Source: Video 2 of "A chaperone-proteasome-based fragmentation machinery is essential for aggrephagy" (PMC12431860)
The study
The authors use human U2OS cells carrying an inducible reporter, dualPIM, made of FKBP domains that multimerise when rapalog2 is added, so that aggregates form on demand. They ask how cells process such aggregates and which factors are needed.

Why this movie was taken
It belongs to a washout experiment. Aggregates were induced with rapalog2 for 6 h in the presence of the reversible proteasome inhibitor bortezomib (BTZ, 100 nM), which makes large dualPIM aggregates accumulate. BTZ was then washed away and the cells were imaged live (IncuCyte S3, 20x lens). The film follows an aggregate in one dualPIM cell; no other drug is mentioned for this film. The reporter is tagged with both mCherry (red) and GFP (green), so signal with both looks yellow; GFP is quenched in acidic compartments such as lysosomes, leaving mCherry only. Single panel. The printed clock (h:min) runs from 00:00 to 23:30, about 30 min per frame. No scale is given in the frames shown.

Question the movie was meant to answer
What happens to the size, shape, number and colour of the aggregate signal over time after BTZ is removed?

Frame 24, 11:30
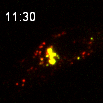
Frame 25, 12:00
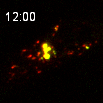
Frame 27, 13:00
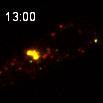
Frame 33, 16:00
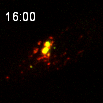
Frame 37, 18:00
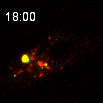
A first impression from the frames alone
The aggregate changes from a knobbly, many-lobed clump to smooth, nearly spherical bodies as it shrinks. Frames: up to about 10:00 the aggregate has angular lobes, clefts, arms and points. From 10:30 to 16:00 its outline becomes progressively smoother (dumbbell, bean, round lobes). By 16:30-17:00 it is two smooth round bodies, and at 18:00 a compact rounded one. Simple erosion of a rigid cluster need not give spheres. Inference: disaggregation may also change the material state, for example chaperone action or loss of cross-links turning a solid network into a gel-like or liquid-like condensate that rounds up under surface tension. Alternatives are selective survival of a few compact round sub-aggregates, or blur and saturation rounding smaller objects. The notes record size and splitting but do not explain the change in shape class.

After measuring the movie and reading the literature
Shrinking protein clump ends as small compact blobs
In one filmed cell a knobbly protein clump shrinks and breaks into a few small rounded pieces, but at this resolution that roundness is about what small size and blur alone would give, and nothing in the film or paper shows that the clump turned liquid.

The tests that would decide the softening claim cannot be run here: no bleaching or unsaturated imaging of the late bodies and no film under continued BTZ or VER. The test that could be run went against it. Everything below from the main movie is one aggregate in one cell.

The clump does differ between its ends. For nine and a half hours it is a lobed mass (circularity 0.39-0.78); at 16:30-17:00 it is two small bodies (0.95-0.98) and at 18:00 one (0.97). A progressive smoothing from 10:30 to 16:00 is not shown: circularity wanders with no significant trend in time (rho 0.23, p=0.47), though solidity tends upward (p=0.059) and circularity follows falling area. Outlines are irregular again at 17:30 and 19:30.

Size is the difficulty. The final bodies are five to six pixels wide, puncta blur is near one pixel, and about half the object is clipped. Early knobbly outlines, shrunk, blurred and clipped, become as round as the late bodies; at middle sizes the real clump is less round than this control. With the weakest blur the late bodies are slightly rounder than the control mean, but within its range.

The behaviour resembles a solid. Lobes touch, part and touch again between 14:30 and 17:30. That a liquid would have merged is inference, lobes were not tracked by identity, and 18:00 may be a merger. The paper's bleaching test recovers only to about 0.2-0.3 in 13 minutes in all three conditions, and the original PIM study reports stable subunits. ED Fig. 1j shows a live cluster of rounded sub-bodies simply coming apart.

Partial repetition: 1 of 2 movies. In Supplementary Video 1 a hooked aggregate becomes more compact without losing area at four of four thresholds, which size cannot explain, but it stays oval. Compaction of a solid or tumbling fits; the cause is untested.

The paper already claims compaction with fragmentation from fixed cells, draws it, prints this movie as ED Fig. 4f, and shows large irregular inclusions persisting after washout when DNAJB6, HSP110 or HSP70 is depleted. It plots size, not outline. A reviewer raised compaction versus condensation. A related PIM paper describes largely spherical aggregates and bigger, more amorphous ones.

Verdict: end shapes seen, gradual rounding not separated from size, material-state change not supported. What remains is compaction of a solid, already the paper's proposal.

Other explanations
1) Solid to liquid or gel, rounding by surface tension (first reader): about 5%. For: single round body at 18:00. Against: its area (47 px) equals the SUM of the 17:00 areas (27.6+19.4), where two merging spheres would project to about 37 px; pieces of 27 and 13 px at 18:30, though the second may be a separate nearby punctum; lobes persist; low FRAP recovery. 2) Compaction of a solid by chaperones/19S as main cause: about 15%. For: smooth dense control bodies v loose knock-down networks; Supplementary Video 1; 00:30-03:00 GFP area at level 80 falls 303 to 243 px while clipped fraction rises 0.45 to 0.66. Against: that gain in solidity (0.94 at 03:00) is lost by 04:30 (0.83), so focus or turning may explain it; cause untested in this movie. 3) Survival of pre-formed round sub-aggregates: within the best reading; supported by ED Fig. 1j, but early interior lobes are clipped here. 4) Pure focus or display artefact: about 5%; puncta blur rises only from 0.97 to 1.16 px.

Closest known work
Nearest: PMC12431860 (source, opened): same movie; reports fragmentation plus compaction of solid aggregates. Left as new: only an outline-over-time measurement in one cell, which did not separate from size. PMC8520732 (opened in passages): PIM aggregates largely spherical, bigger ones more amorphous - same size-shape link, but across expression levels, not time. PMC6185936 (opened in passages): limited FRAP recovery and stable subunits; no outline analysis found. PMC12059050 (opened in passages): BTZ-washout aggresomes break up through p97 before piecemeal autophagy; notes reduced liquidity; no rounding found. PMC13286942 (opened in passages): review by a source author; fragmentation and compaction as a cause of receptor clustering 'not experimentally proven'. PMC13270050 (opened in passages): p62 droplets go from fluid to compact gel before autophagy - opposite direction, liquid start.

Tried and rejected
Against the first reader: no significant time trend in circularity at 10:30-16:00; late shapes irregular again at 17:30 and 19:30; null reproduces final roundness. Against my own reading: with weak blur and no clipping the final bodies are a little rounder than the null mean (0.93 v 0.87) though in range; solidity in frames 22-33 tends upward (p=0.059); Supplementary Video 1 is not explained by size (circularity with area rho 0.28 at level 100); 18:00 could be a merger. Too few early isolated puncta to compare roundness early v late (3 and 2 objects). Red channel has the same general direction but is contaminated by lysosomal puncta. Early compaction 00:30-03:00 not sustained. The null starts from already blurred, clipped outlines and tests only outline. Video 11 too small.

